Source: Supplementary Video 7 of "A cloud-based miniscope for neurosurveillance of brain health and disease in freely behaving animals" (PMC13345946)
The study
The authors built a head-mounted, internet-controlled miniscope that records neuronal calcium and blood-related signals from the mouse cortex for a day or longer, and used it in healthy mice and in seizure and brain tumour models.

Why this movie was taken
It displays a 24 h recording from one healthy, freely moving C57BL/6J mouse (M2), imaged through a cranial window about 3 mm wide over sensorimotor cortex. Virally delivered GCaMP6s reports neuronal calcium. Images were acquired about every 5 s. Top row, left to right: behaviour camera; neuronal activity (NeuACT, green, z-score); change in total haemoglobin, a measure of blood volume (ΔHbT, grey, µM); oxygen saturation in vessels (HbSat, blue low to red high, %); blood flow from laser speckle (CBF, same colours, arbitrary units). HbSat and CBF maps are denoised. Below: 24 h traces of these signals and of behaviour (MM, minimally mobile; INT, intermediate; R, running). Each image has its own clock; in the last frame some read 00 h 00 min and others 23 h 55 min. Scale bars 500 µm. The small square is not explained.

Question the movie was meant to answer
How do neuronal activity, blood signals and behaviour vary over a day in one animal, and does image quality hold up?

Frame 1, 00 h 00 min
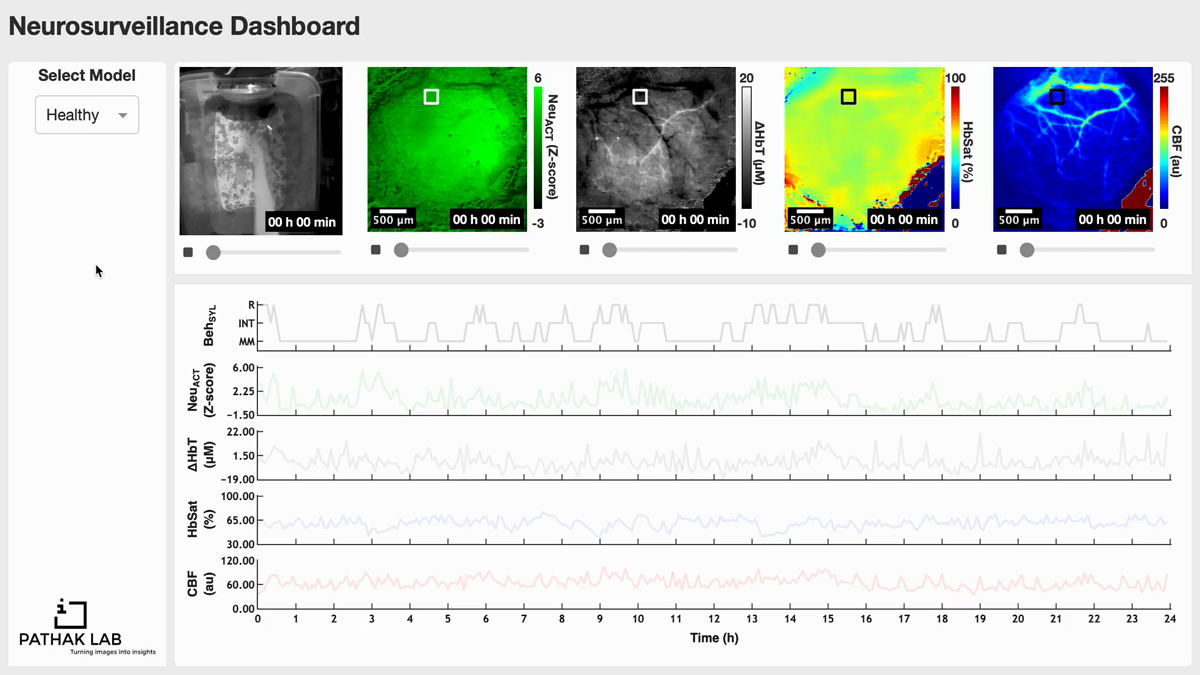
The sensorimotor cortex of an awake mouse is filmed here as a working unit of neurons and the vessels that feed them. Firing neurons admit calcium, which GCaMP6s reports; at one image every 5 s, a slow sensor and no cellular resolution, this is pooled population activity rather than spikes. Neurons hold little energy reserve, so in healthy cortex active neurons, astrocytes and interneurons signal arterioles to dilate. Flow and blood volume then rise within seconds, usually delivering more oxygen than is consumed, while arousal and locomotion add brain-wide drive. The recording asks how this coupling follows behaviour over a day.

At the start the cortex is engaged: the mouse is scored as running, and calcium is well above baseline across most of the window, strongest on one side. Average flow is low, near 38 units, so supply does not yet match this activity, or the flow signal has not settled. A branching pial tree stands out with raised haemoglobin, probably dilated arterioles, while other vessels, including the large marginal trunk, show values below baseline, perhaps veins. Flow is fastest in the large surface vessels, since capillaries are unresolved, and saturation is intermediate, near 60%, as expected where arterial, capillary and venous blood mix. The extreme values in one corner are probably invalid measurements, not physiology. One frame cannot establish coupling.

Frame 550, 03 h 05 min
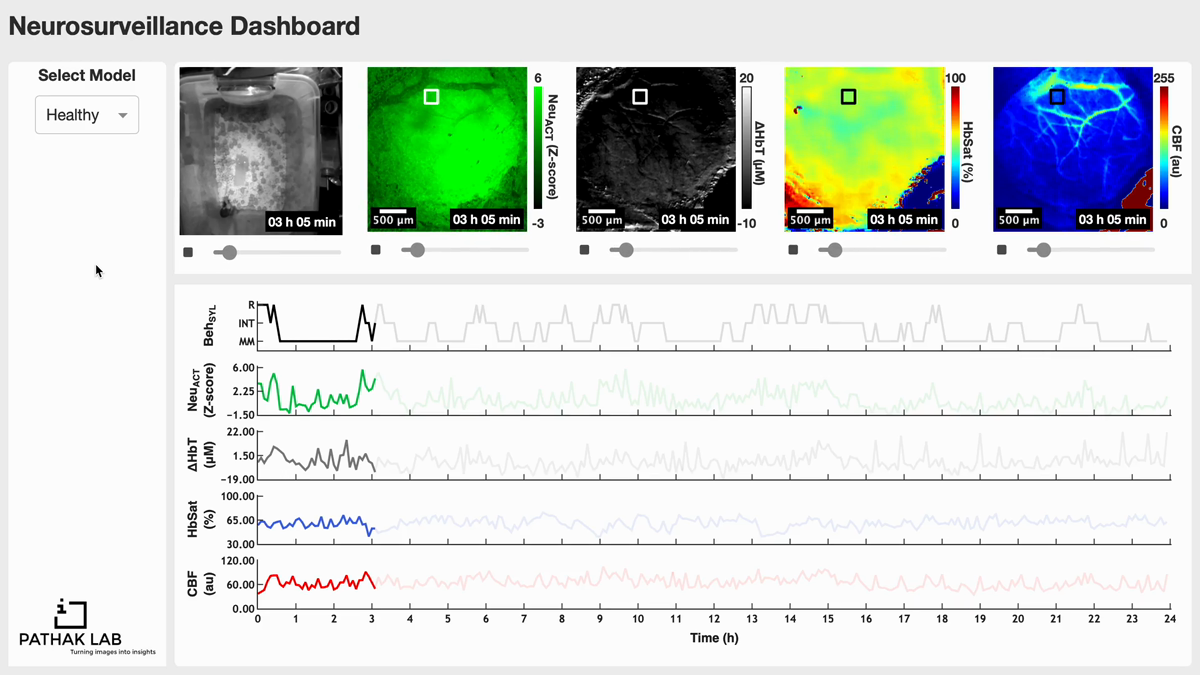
The cortex passes from an active state into a long quiet one and back, with neurons following behaviour more closely than blood does. During the first running bout flow about doubles within 20 min, and haemoglobin rises broadly around the pial tree by 25–30 min, as expected if arterioles dilate. The mouse then stays minimally mobile for about two hours: calcium falls apart from brief pulses, and blood volume is often below baseline. Yet volume and flow surge together in single samples near 1 h 35 min, 1 h 55 min and 2 h 20 min. Some of this rest may be sleep, when arterioles and blood volume swell strongly in mice (PMC7758068), but nothing here stages it.

Near 2 h 45 min the mouse runs, and calcium and flow climb together. By 3 h 05 min calcium is high across most of the window, while volume and flow have fallen. Saturation drops abruptly to about 43% at 2 h 55 min, when parts of the large marginal vessel read almost zero, which is not physiological. Embossed vessel edges appear within ten minutes, so a small brain or lens shift with spectral error is likelier than demand outrunning supply. Less absorbing blood can also inflate GCaMP6s signal. Samples minutes apart cannot resolve second-scale coupling.

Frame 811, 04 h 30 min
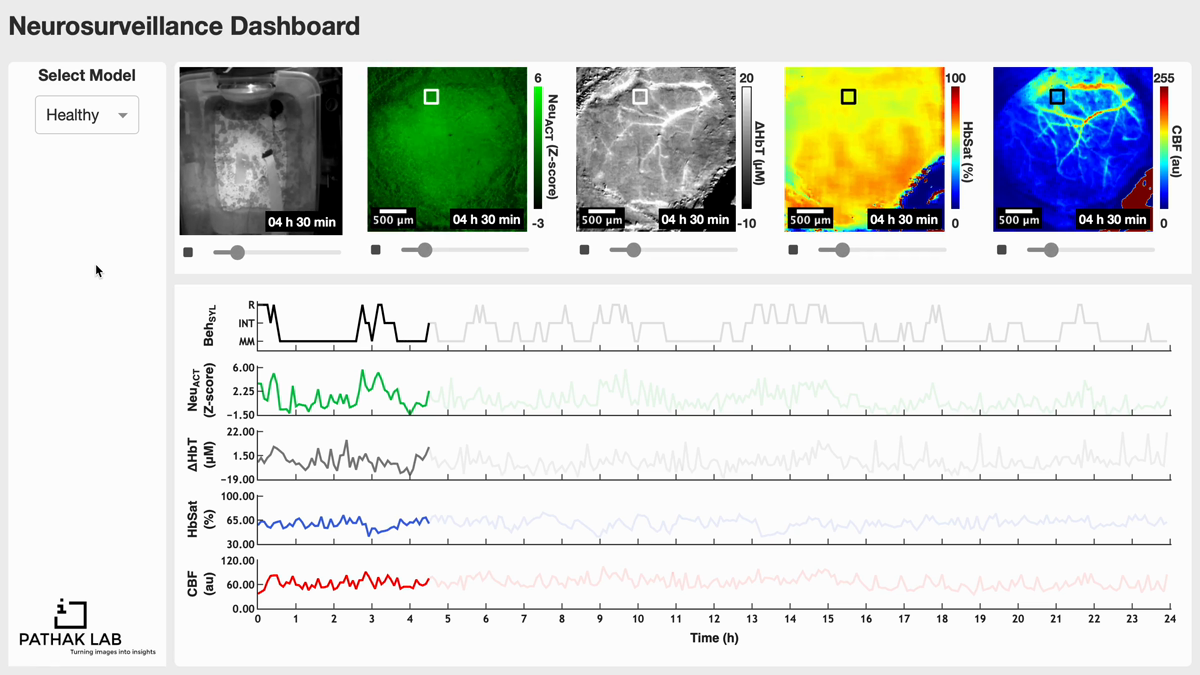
The cortex winds down after a second running bout, then re-engages with a different blood response. Around 3 h 10 min the mouse runs again and calcium stays high, yet saturation remains near 47–50%, so the earlier drop was a lasting step. Flow is at or above its usual level for much of this time, and locomotion normally raises cortical oxygenation in mice (PMC6893036), so extraction alone explains the step poorly. A spectral offset after the tissue or lens shift, or altered breathing, remains possible. As the mouse settles, calcium falls and saturation climbs above 60% while blood volume is low; quieter neurons extracting less oxygen could contribute.

By 4 h, calcium and blood volume are both near their lowest. This makes reduced blood absorption alone a weaker explanation for the earlier high GCaMP6s signal.

By 4 h 10 min the pial tree refills and flow rises while the mouse is still minimally mobile and calcium is low, so local firing seems an incomplete explanation; neuromodulatory, sleep-related or systemic drive may contribute. At 4 h 30 min movement and calcium rise, volume and flow are raised, and saturation stays above 60%, as expected when arterioles dilate and supply keeps pace with demand.

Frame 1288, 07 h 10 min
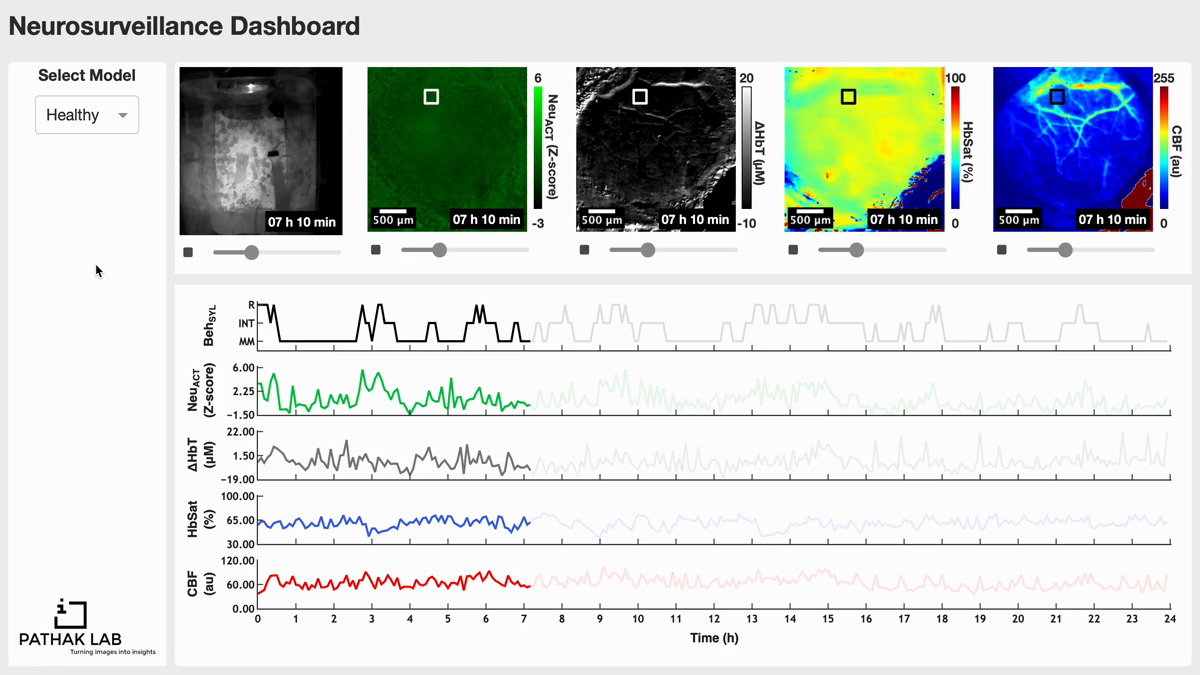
The cortex cycles through short active bouts, and its blood signals separate further from one another. Near 5 h neurons peak while the mouse is minimally mobile, so locomotion is not the only drive; brief arousal or grooming is possible. By 5 h 20 min the pial tree is full and flow is raised although calcium is only moderate.

Running near 5 h 45 min brings calcium and flow up, and volume peaks with them at 5 h 50 min. Flow stays high to about 6 h 10 min after calcium and volume have dropped, so faster flow without larger surface volume might reflect perfusion pressure or downstream resistance. Saturation is near 70% at 6 h but falls to about 54% by 6 h 15 min while flow is still moderate, so a lasting surplus of oxygen is not evident.

At 6 h 35 min volume and flow rise in the resting mouse with low calcium, yet saturation is near 50% and stays low at 6 h 40 min. Reduced delivery therefore explains the fall poorly. The sharpest drop lies along the edge of the large marginal vessel, where near-zero values suggest spectral or alignment error; that vessel may be a vein, weakening my blanket arteriole label. By 7 h 10 min saturation is back above 60% while calcium and volume stay low.

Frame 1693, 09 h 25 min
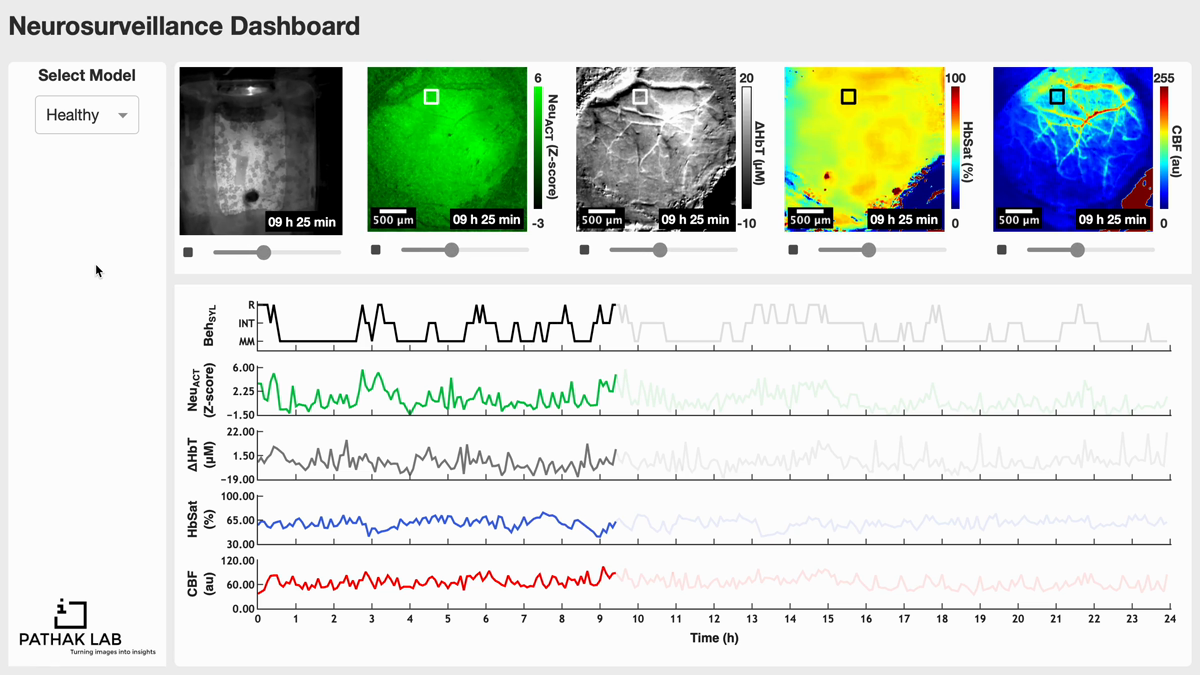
The cortex goes from rest into a sustained active bout, with saturation falling before neurons engage. At 7 h 30 min the resting mouse has low calcium, below-baseline blood volume and saturation near 75%, consistent with little oxygen extraction. Saturation is already below 60% by 8 h, before the brief run at 8 h 05 min and the calcium pulse at 8 h 15 min, so those cannot have started the fall.

At 8 h 40 min the pial tree and its finer branches fill and flow surges although the mouse is minimally mobile and calcium is low, repeating the 4 h 10 min mismatch. Sleep-related or systemic dilation is plausible.

Saturation then slides to about 40% by 8 h 55 min, while calcium is still low and the mouse has reached only intermediate movement. Running and high calcium arrive at 9 h, so active neurons outpacing delivery cannot explain this fall; changed breathing or spectral error is likelier. Flow peaks at 9 h 05 min, and by 9 h 25 min volume and saturation have risen while neurons remain active. Because extra blood should dim GCaMP6s, this calcium rise is probably neuronal. Embossed vessel edges still signal a shifted tissue or lens.

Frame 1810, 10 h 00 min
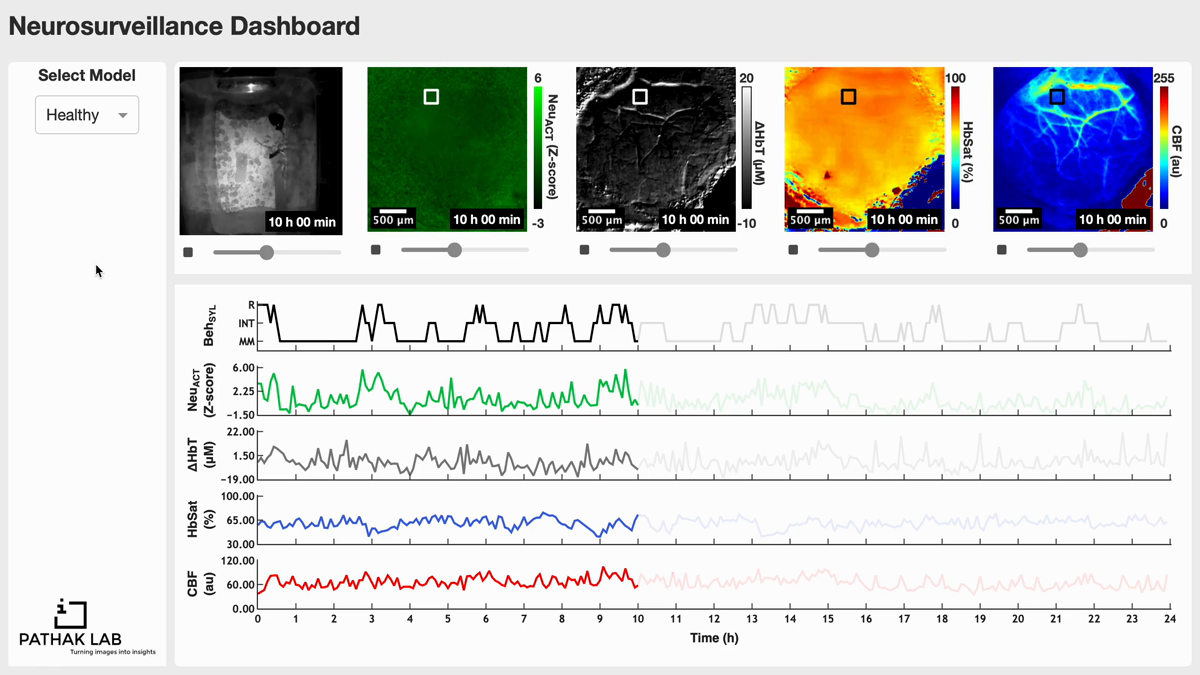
The cortex fires one more strong burst, then goes quiet as the mouse moves from running to minimally mobile. Between 9 h 25 min and 9 h 35 min calcium eases and saturation rises. At 9 h 40 min calcium reaches one of its highest levels so far as blood volume rises and saturation falls, consistent with active neurons extracting more oxygen even as vessels fill. Extra blood should dim GCaMP6s, so this burst is probably neuronal.

By 9 h 50 min calcium and volume have collapsed, yet saturation is still low; it recovers only by 10 h, to above 70%, as flow drops. Higher saturation despite slower flow suggests consumption has fallen further than delivery. Preferential loss of venous blood or spectral error could also contribute.

The embossed vessel edges persist in the resting mouse, so I would now read them as a lasting shift of tissue or lens rather than ongoing movement.

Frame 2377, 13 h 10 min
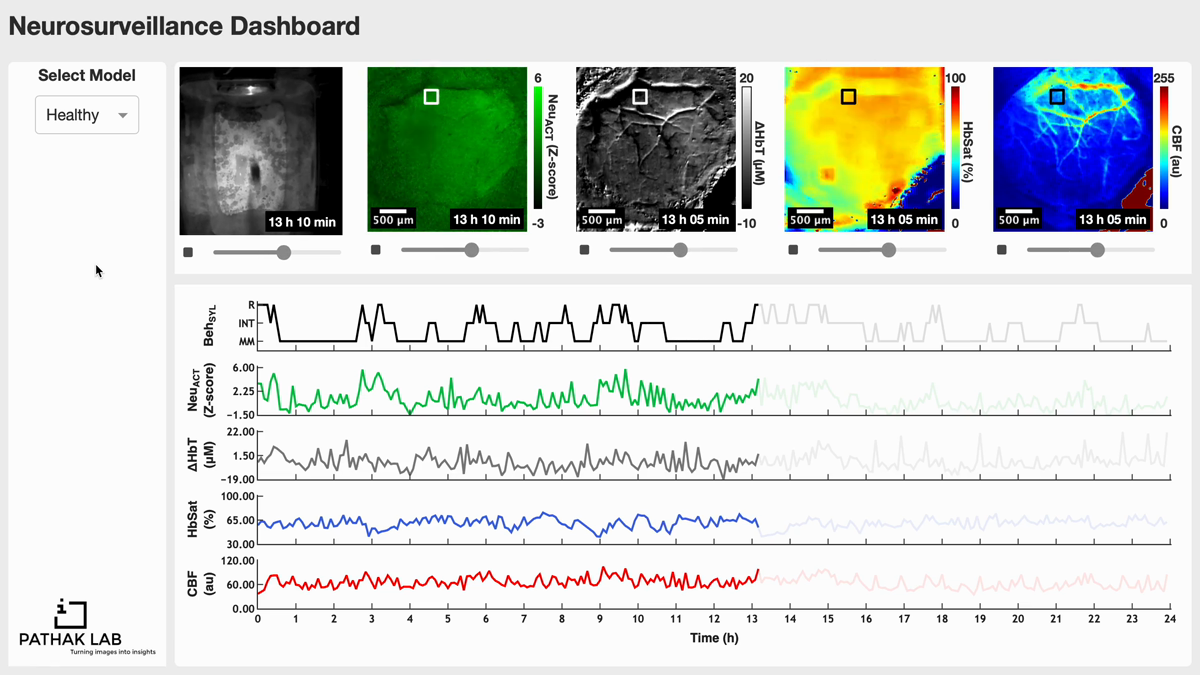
The cortex winds down through a series of shrinking calcium pulses, rests, then re-engages as the mouse runs. At 10 h 30 min, with intermediate movement, neurons are active, volume and flow are raised, and saturation is just under 50%. Extraction outpacing a raised supply is possible, though at such high flow spectral error is also possible. The pulses are weaker once the mouse is minimally mobile.

At 11 h 15 min, and again at 11 h 35 min, blood volume rises across the tissue as well as the pial tree although the mouse is at rest and calcium is low. Flow climbs with it to levels seen during running, so arterioles have probably dilated; saturation near 67% argues against simple pooling of venous blood. These are the clearest resting mismatches so far. Sleep-related or systemic dilation is plausible, but sleep was not staged. Volume then reaches its lowest value so far near 12 h 15 min, and by 12 h 35 min calcium, volume and flow are all low.

Running from 13 h 05 min brings calcium and flow to a joint peak at 13 h 10 min, while volume recovers only modestly. Faster flow could therefore reflect perfusion pressure or small-vessel dilation. Saturation begins to fall in this last sample, for reasons it cannot yet show.

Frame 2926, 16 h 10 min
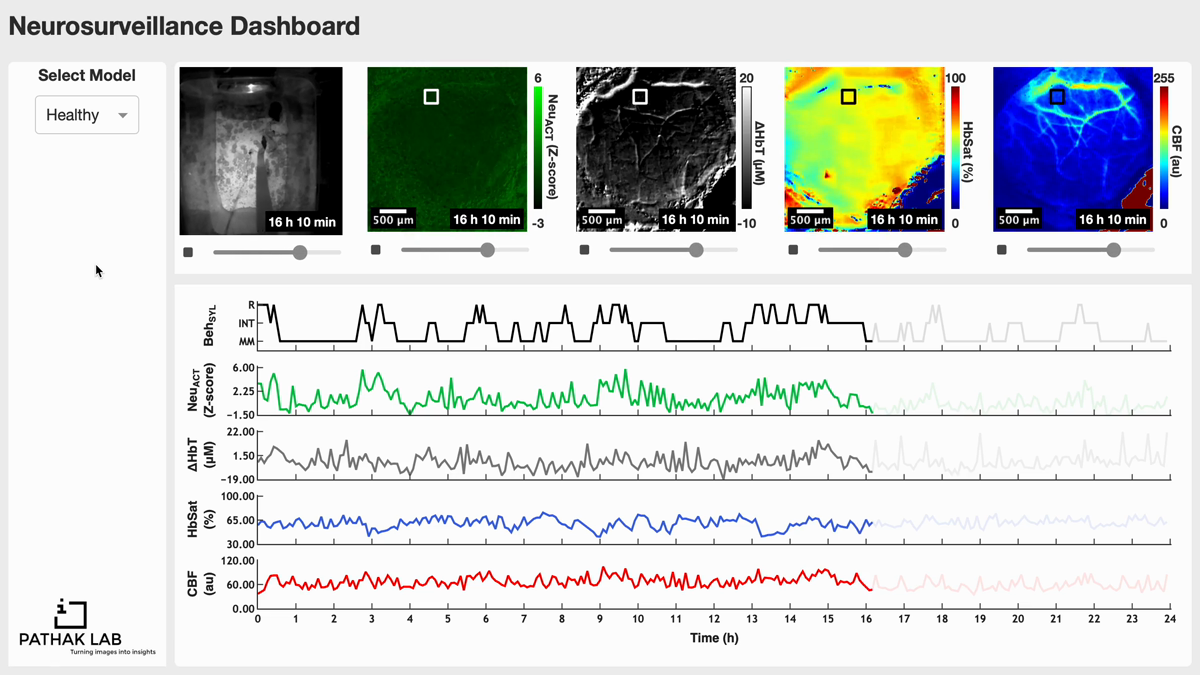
The cortex goes through its longest active stretch so far, with flow and blood volume building to a late peak. The mouse alternates running and intermediate movement for nearly two hours. Saturation drops within minutes near 13 h 10 min and stays around 41–47% for about 40 min, the third deep fall of the day. Flow stays above its resting level and calcium is mostly moderate, so neither poor delivery nor unusual demand explains so abrupt and widespread a step. Raw red reflectance from this recording (Supplementary Video 6), which extra deoxyhaemoglobin should darken, does not darken, so spectral error is a strong alternative.

By 14 h 05 min blood fills the tissue as well as the pial tree and saturation has risen to 57%; it nears 70% at 14 h 30 min while calcium is still high. Volume and flow peak between 14 h 45 min and 15 h. A compact bright spot near the window centre at 15 h 05 min is probably a reflecting fleck, not local firing.

Neurons quieten during intermediate movement, and volume falls well below baseline by 15 h 25 min. A small calcium rise near 15 h 40 min comes with partial refilling. At 16 h 10 min the mouse is minimally mobile, and calcium, volume and flow are low with saturation near 60%, suggesting that supply and demand have fallen together.

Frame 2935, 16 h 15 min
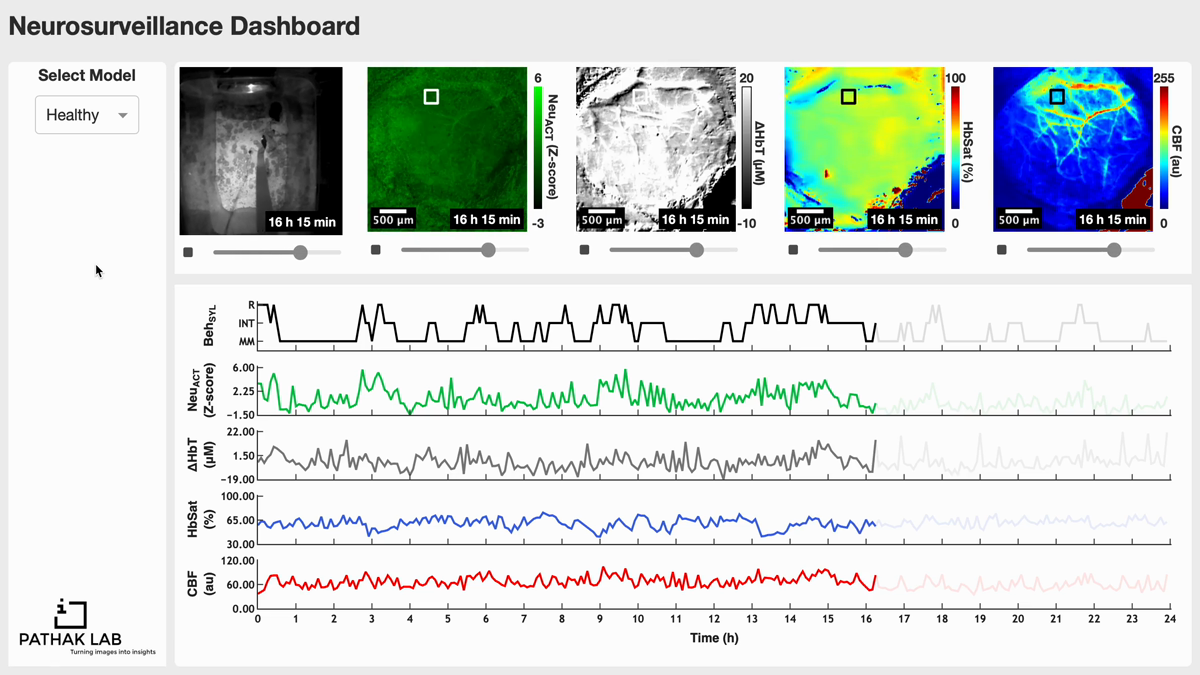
The cortex fills with blood within five minutes as the resting mouse briefly returns to intermediate movement. Average haemoglobin climbs from about 11 µM below baseline to 14 µM above it, in the tissue between vessels as well as the pial tree, so small vessels have probably filled too. Flow rises together with volume in the large vessels and their branches, which favours arteriolar dilation over pooled venous blood. Movement can also inflate speckle flow.

Neurons recover only modestly, to near baseline, so local firing alone poorly explains so large a surge. Arousal or systemic drive probably adds to it, and a dilation begun during rest is possible, since one sample cannot order these events. Saturation stays just under 60% despite the extra flow, perhaps because venous blood volume or extraction rose too.

The embossed marginal edges look altered mainly because the filled tissue is now so bright. In the raw recording of the same day (Supplementary Video 6) green reflectance darkens by about a tenth here while the vessels move only a few micrometres, so real filling is likelier than displacement.

